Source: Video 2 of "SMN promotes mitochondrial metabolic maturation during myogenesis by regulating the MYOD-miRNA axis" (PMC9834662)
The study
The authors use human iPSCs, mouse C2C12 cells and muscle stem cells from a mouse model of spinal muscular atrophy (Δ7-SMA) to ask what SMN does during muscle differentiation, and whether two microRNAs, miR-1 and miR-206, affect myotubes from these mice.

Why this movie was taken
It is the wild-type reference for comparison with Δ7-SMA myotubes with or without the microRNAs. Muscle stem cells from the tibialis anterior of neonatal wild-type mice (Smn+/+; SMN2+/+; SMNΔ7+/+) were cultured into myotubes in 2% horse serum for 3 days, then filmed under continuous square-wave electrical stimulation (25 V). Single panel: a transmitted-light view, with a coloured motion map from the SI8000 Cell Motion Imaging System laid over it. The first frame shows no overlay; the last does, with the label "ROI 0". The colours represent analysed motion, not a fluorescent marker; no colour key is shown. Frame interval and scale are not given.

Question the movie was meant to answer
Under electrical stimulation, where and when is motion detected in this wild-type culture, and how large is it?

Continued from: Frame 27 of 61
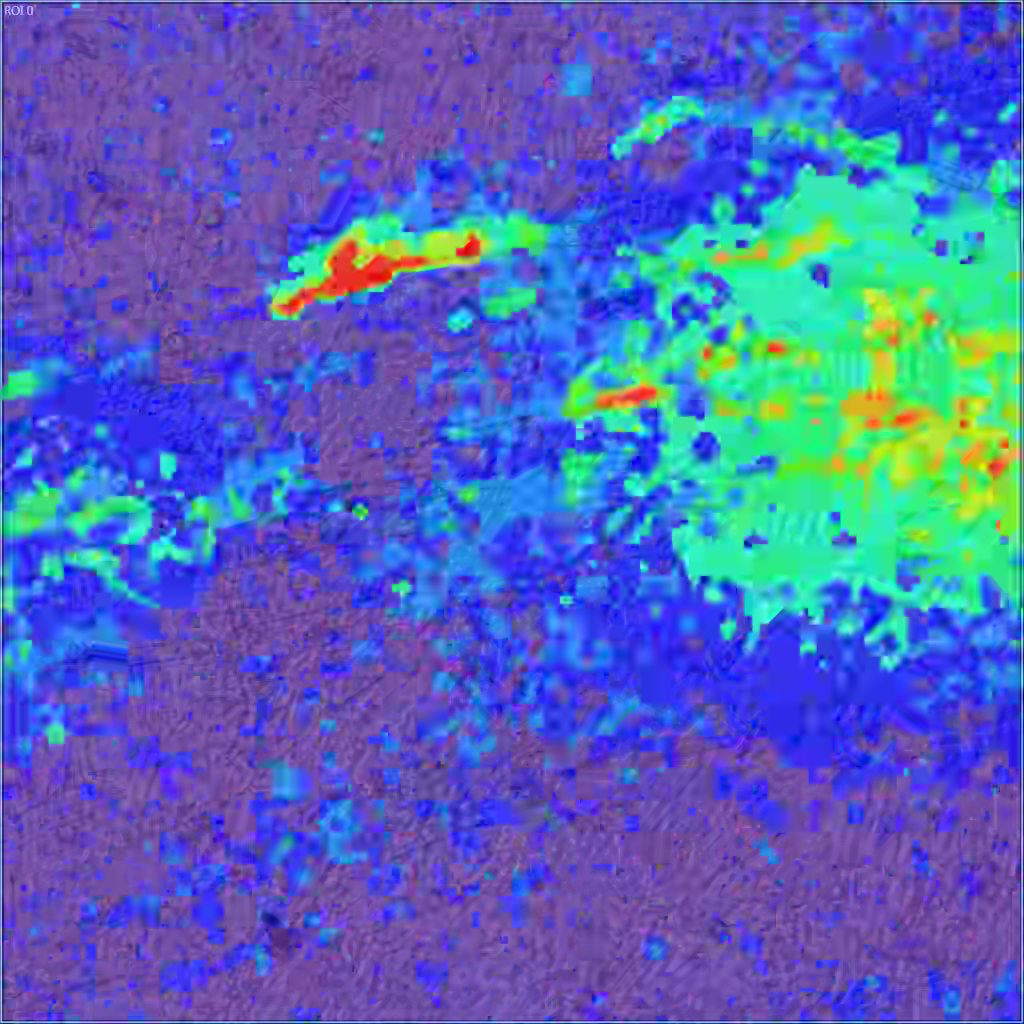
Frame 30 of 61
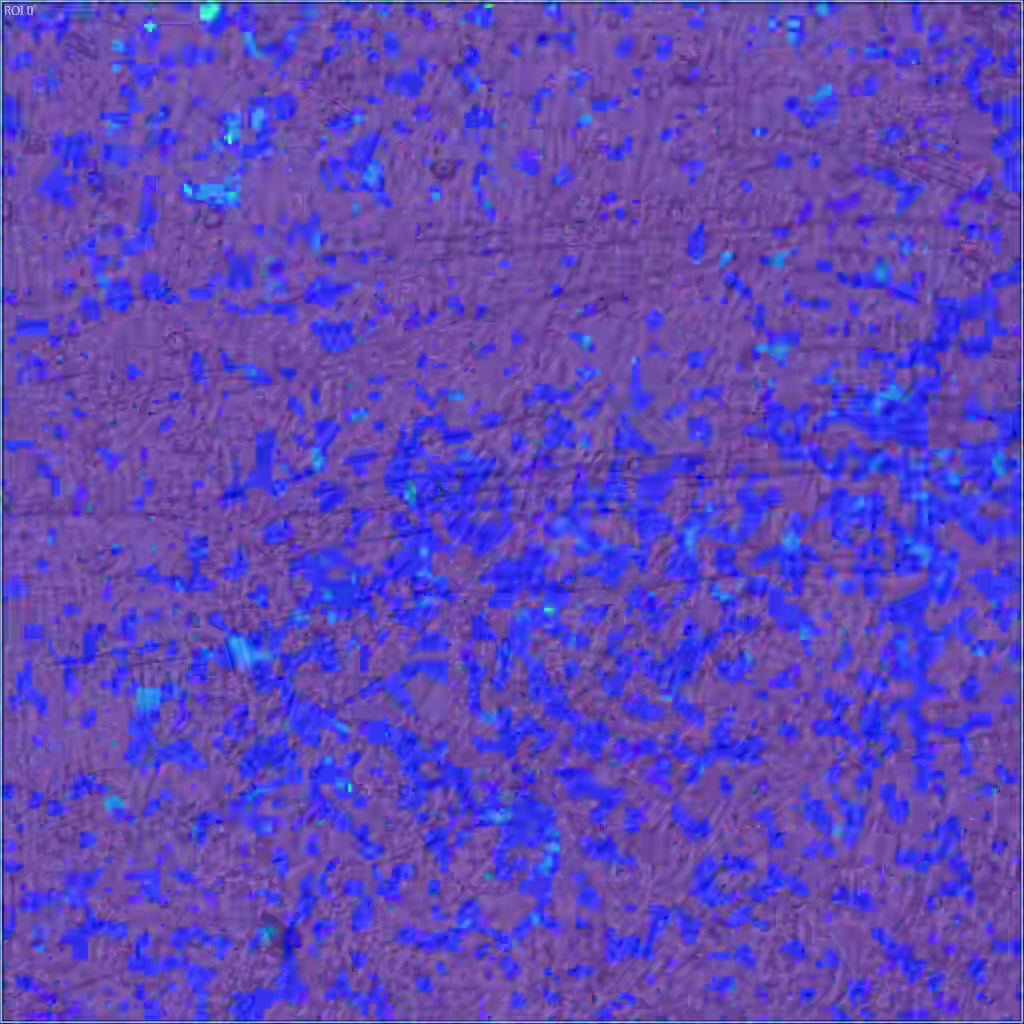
The bundle recoils from its peak over several frames while the outlying myotubes stop moving without letting go. One frame after the peak, the bundle keeps only narrow moving strips along myotube axes within a broad, weak surround. That motion becomes diffuse by frame 29, then breaks into specks that ignore the axes and are probably mostly background. In the unanalysed recording of this field, the bundle's core slides back from its peak to less than a third of it by frame 30, whereas its surround, the opposite side and the outlying cells stay displaced. Low motion now therefore means held tension, not rest.

The map shows no separate second peak this time, probably because its frames caught the end of shortening and the start of the core's recoil together. The outlying band's weakening motion at frame 28 is the last part of its sideways pull. The stretch between the moving ends starts moving weakly as they slow, so my stationary point at frame 27 was at most momentary; slack being redistributed is one possibility.

A separate oblique row of small patches moves for one frame after the main peak, possibly a thin myotube responding late or being tugged.

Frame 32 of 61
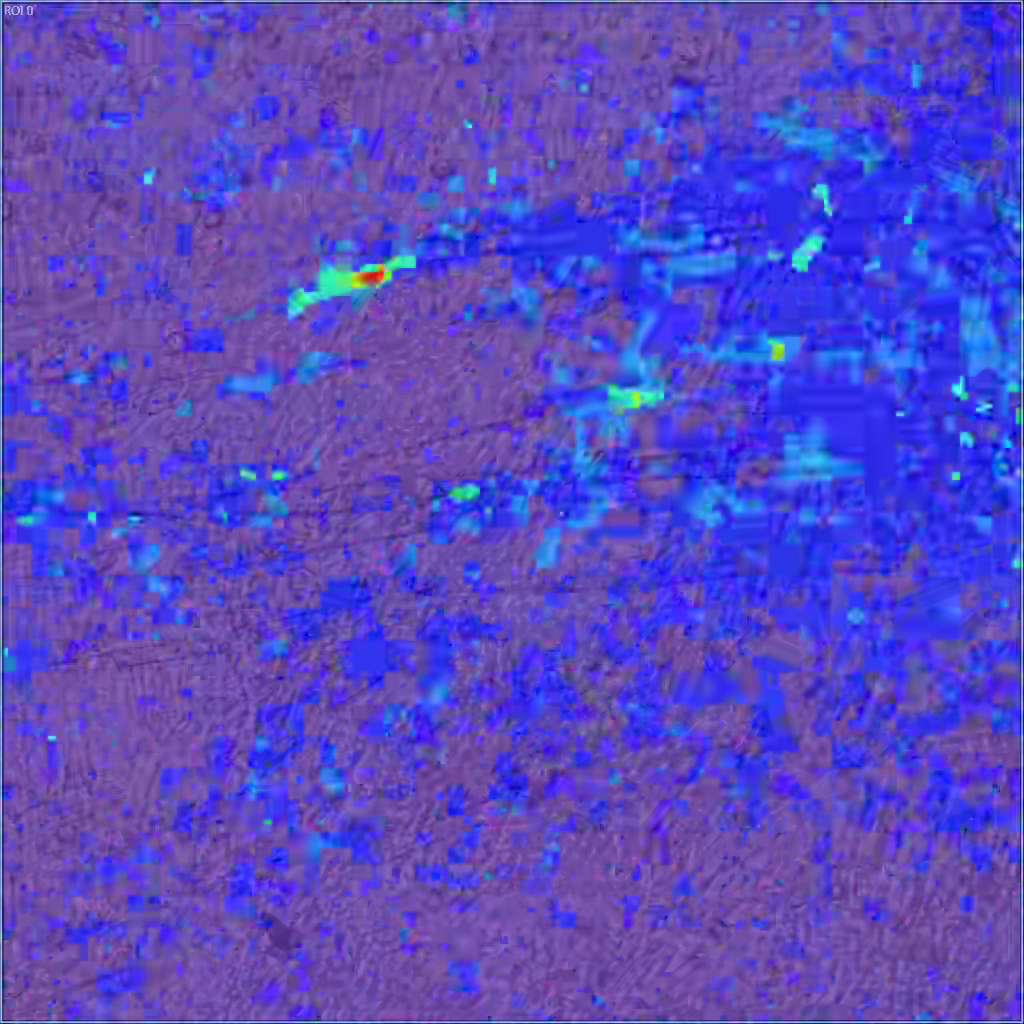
The myotubes start to release this contraction, four frames after its onset, and again unevenly. Strong motion appears in one frame as three separate bands along myotube axes, with a broad weaker area beside them, probably attached cells moving back with them. One frame later those bands break into weak strips, while a band roughly in line with one of them, barely moving before, becomes the strongest in the field. Much of the rest of the culture stays near background.

Movements at frames 10 and 15, then 27 and 31, form pairs: a synchronous contraction, then a staggered return. The unanalysed recording of this field supports this, because the bundle keeps creeping back toward its resting position and the outlying cells are still displaced when their band begins to move. Contraction starts together because one stimulus can excite all the cells at once; letting go depends on each cell's calcium clearance, sarcomeres and attachments, so it need not be synchronous. A slack stretch recoiling after its neighbour could produce the handover between the two aligned bands.

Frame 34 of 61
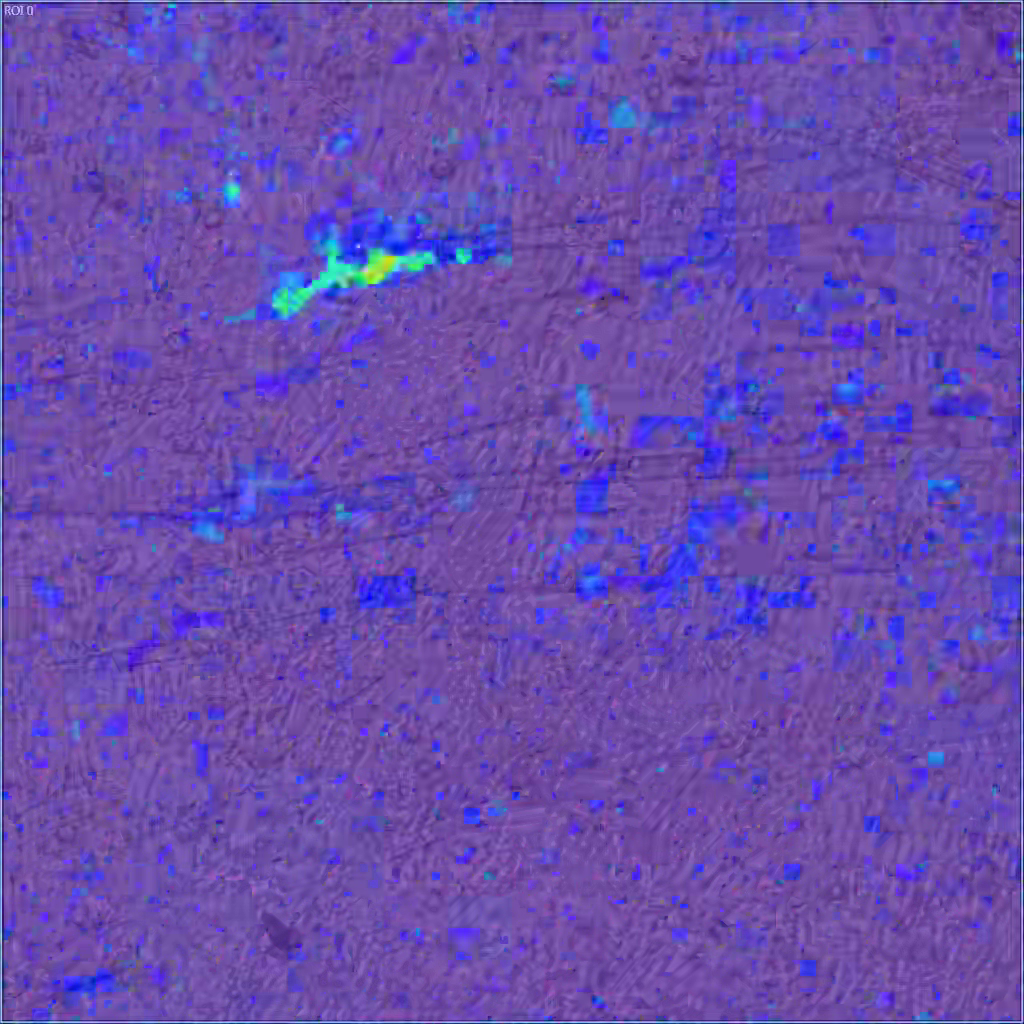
The bundle comes to rest while one outlying myotube, or a small group, is still springing back. Motion around the bundle falls in two steps to scattered specks, but the outlying band stays strongest for three frames, spreads further along its axis and weakens only slightly. By frame 34 a weak fringe lies along one side, probably attached cells being dragged. Another myotube briefly shows a weak, spindle-shaped patch, then fades.

The unanalysed recording of this field shows the outlying cells covering about half of their return by frame 33 and nearly all of it by frame 34, so this is late release rather than a delayed or spontaneous contraction. Slower calcium clearance, or a slack stretch freed by its neighbour, could delay it.

The staggered finish repeats frames 15 to 20, and the pairs are spaced alike: contraction onsets 17 frames apart, release onsets 16. That favours one repeating cycle of synchronous shortening followed by uneven release. It predicts another contraction near frame 44. The outlying cells' lag has now accompanied both releases.

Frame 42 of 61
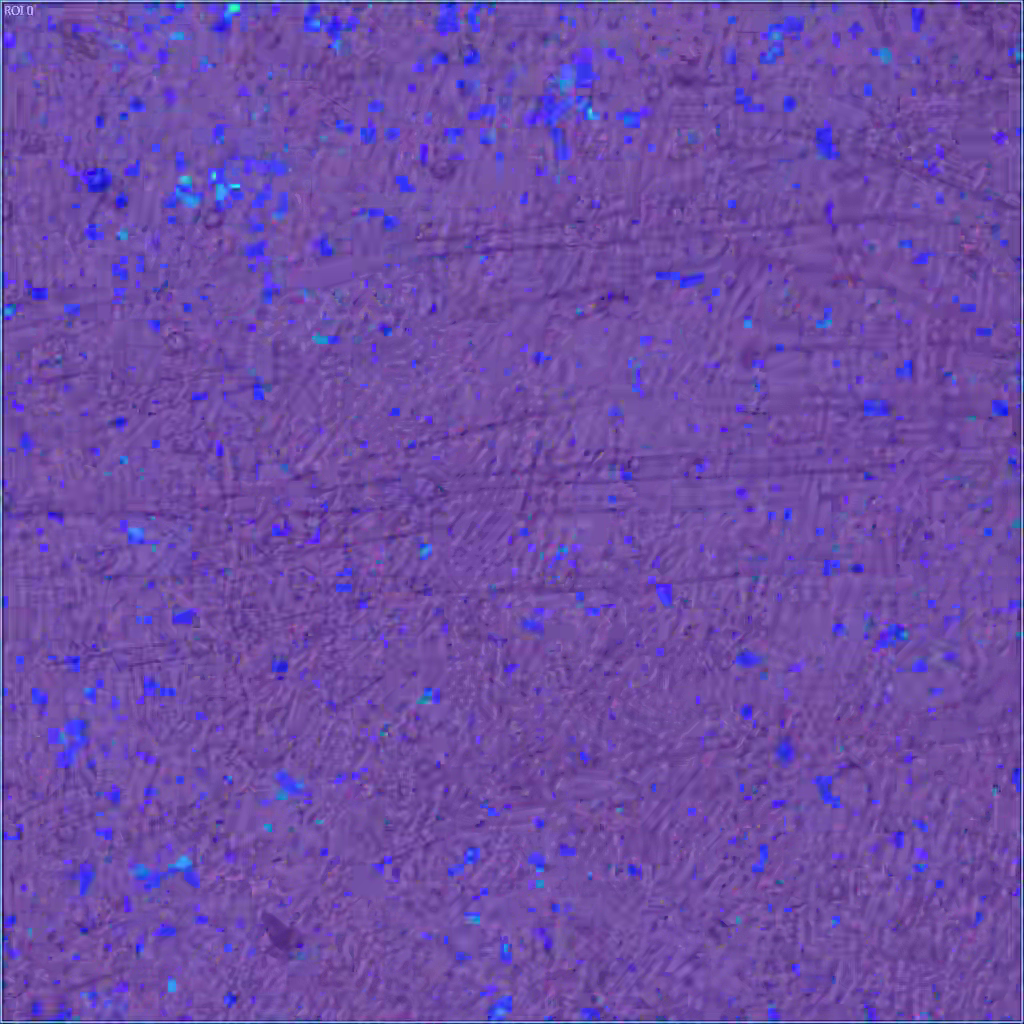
The myotubes have relaxed and now rest between contractions. The outlying myotube or small group again finishes last: its motion drops steeply by frame 35 to a short, weak patch, and a faint streak along its axis lingers to about frame 38. This fits most of the recoil ending quickly, with a slow tail as the last calcium is pumped back and elastic elements settle. No bands return at the bundle, and frame 42 shows little beyond specks, as a cycle with its next onset near frame 44 would require, though that onset is still untested.

Weak specks build over nearly the whole field to frame 39, then fade, again ignoring myotube axes. A similar rise came at a comparable delay after the first contraction, so random noise is less likely; a recurring compression effect, tiny field shift or slow culture-wide settling remain possible.

Small spots near the outlying myotube keep flickering through rest, so they are probably loose cells wobbling.

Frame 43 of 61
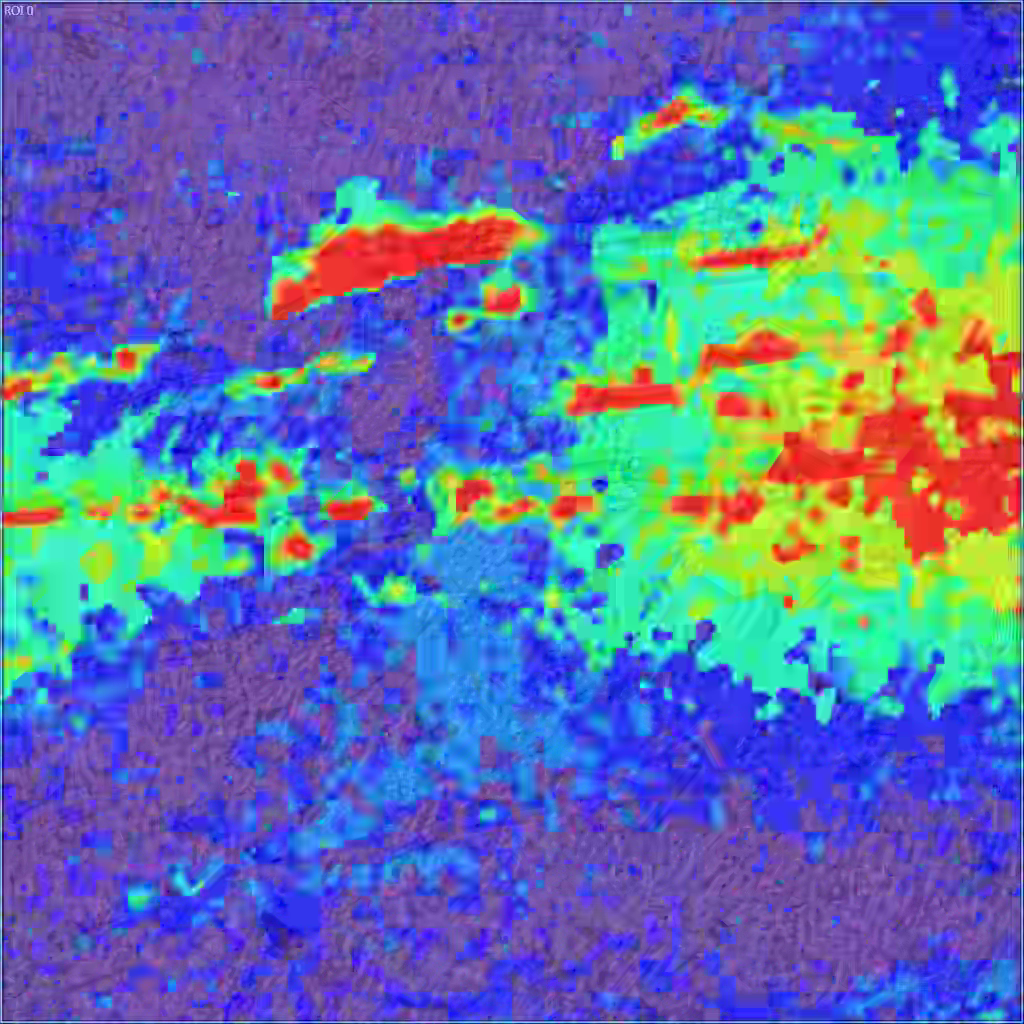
The myotubes contract again almost on schedule, going from rest to strong motion within one frame at the bundle, in a separate myotube or small group, and along long edges on the opposite side. The main onsets now fall at frames 10, 27 and 43, about 16 to 17 frames apart. Regular timing plus simultaneous onset at separated sites favours field pulses triggering calcium release in many cells together, as in stimulated C2C12 myotubes, whose contractions follow the pulses (PMC3534077); rhythmic spontaneous twitching in mechanically linked myotubes is less likely but not excluded without a pulse marker.

Around the bundle, motion falls off in steps across cells without clear myotube edges and reaches near background, as expected if contracting myotubes pull attached cells and matrix. The stretch between the two moving sides again moves least. Since the sides were drawn toward each other in the previous contraction, it may lie where opposing pulls nearly balance, though firm anchoring is also possible. If the cycle holds, staggered release should follow near frames 47 to 48.

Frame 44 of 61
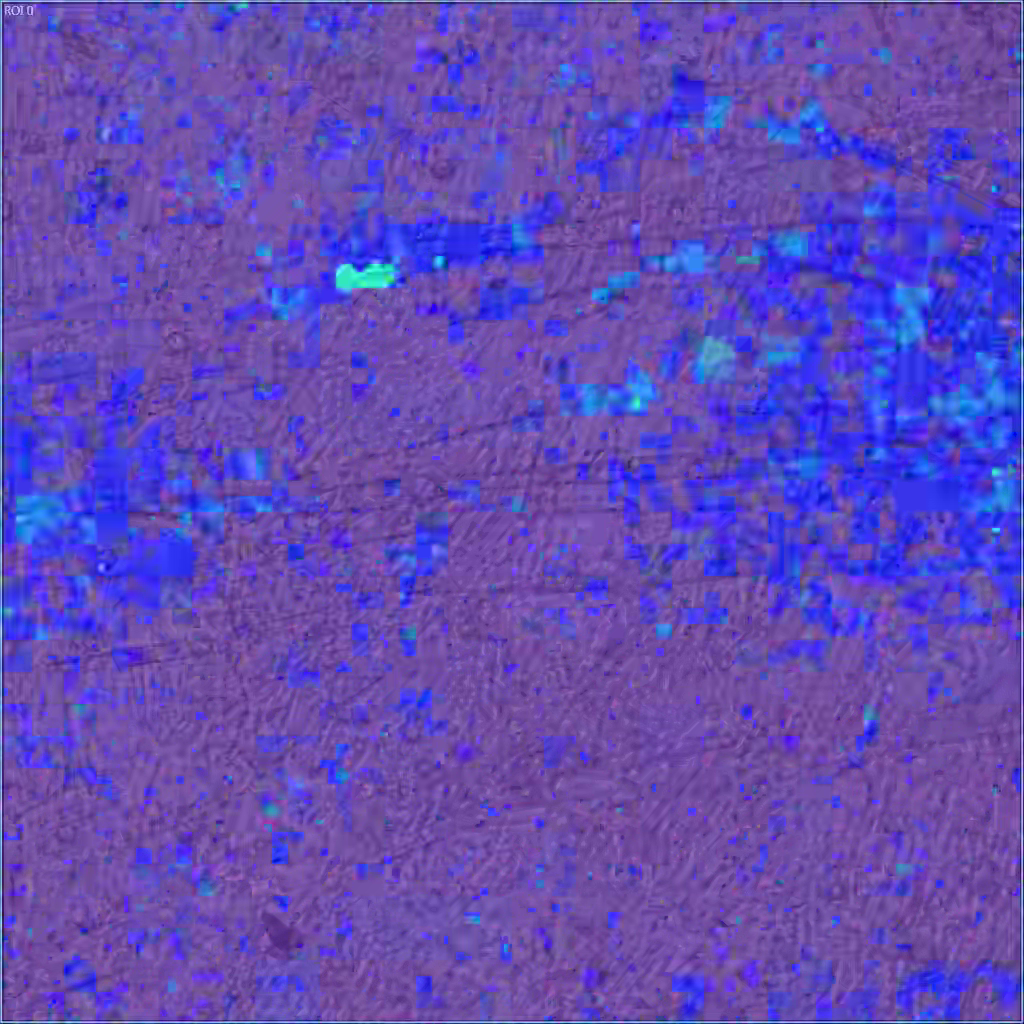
The myotubes have stopped almost as abruptly as they started: strong motion lasts a single frame, then falls to weak remnants at the bundle and on the opposite side. A motion map falls silent when cells stop, whether they are relaxed or still held short by calcium-activated cross-bridges. Here they are probably held: in the unanalysed recording of this field, the bundle, the opposite side and the outlying cells are all displaced from rest at this point. The sharp collapse resembles the first contraction more than the second, which left a broad, weak surround, perhaps because the map frames caught different parts of a fast movement. If the bundle behaves as it did then, its core should partly recoil within a frame or two.

The broad moving surround stops along with the myotubes, supporting the view that these cells and matrix are carried passively. The outlying myotube or small group keeps one short moving segment within its former band, suggesting uneven settling along its length, perhaps where sarcomeres or attachments are weaker. The staggered release has not yet begun.

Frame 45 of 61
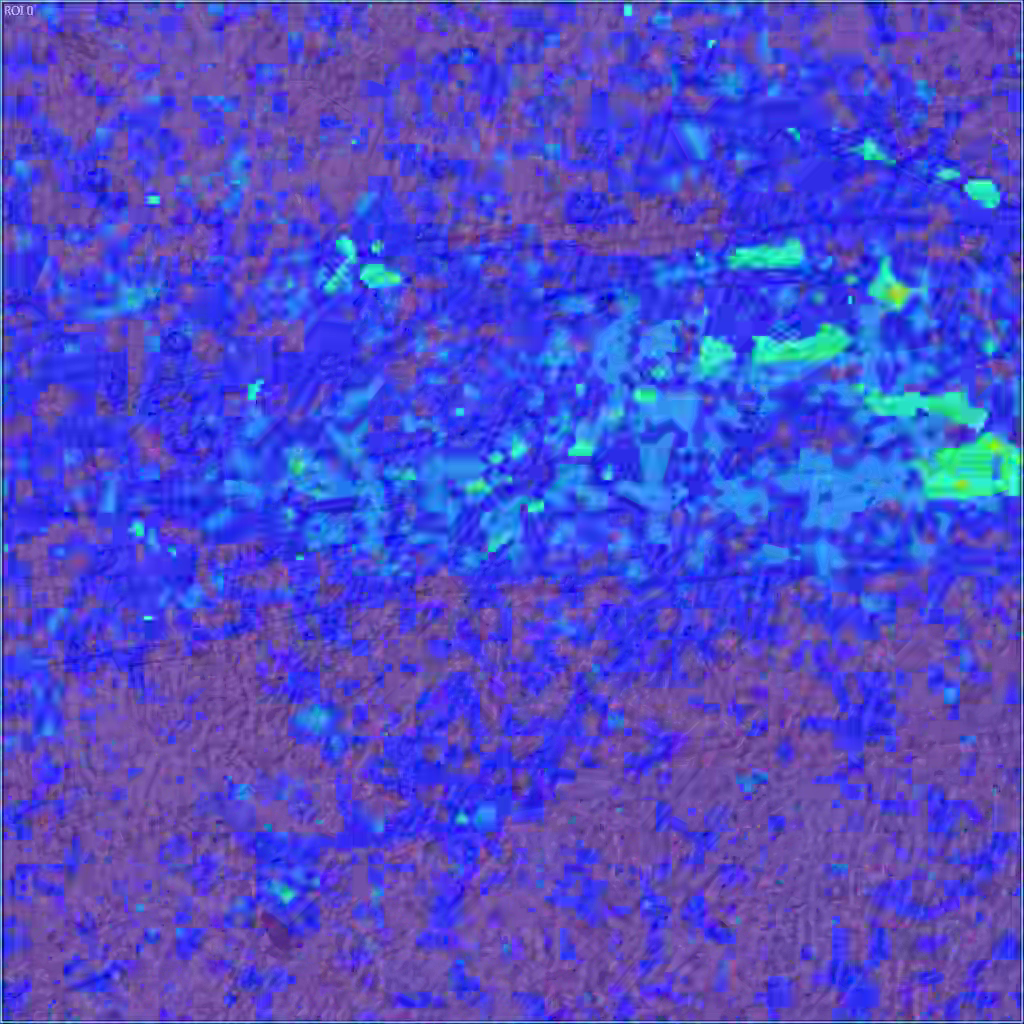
The bundle probably yields a little now while the other myotubes keep holding. Motion returns two frames after onset, and bands reappear along the myotube axes at the bundle within a broad, weaker surround, matching the two-peaked course of the first contraction. In the unanalysed recording of this field, the bundle's core slides part of the way back, but its surround, the opposite side and the outlying cells stay displaced, so this is partial recoil rather than full relaxation. As calcium release falls from its early peak, fewer cross-bridges would be attached and stretched elastic elements could pull the core back; unequal pulling along the same myotubes would look similar.

The stretch between the two sides, nearly still at frame 43, now moves weakly across most of its width, so firm anchoring no longer explains its stillness. It may have been held in balance while both sides pulled, then shifted as the bundle gave way and the opposite side did not. Most of this weak motion stays in the zone of long myotubes and thins out beyond it, so background noise alone is unlikely. The outlying myotube's single moving segment has broken into small patches, probably small adjustments while it holds.

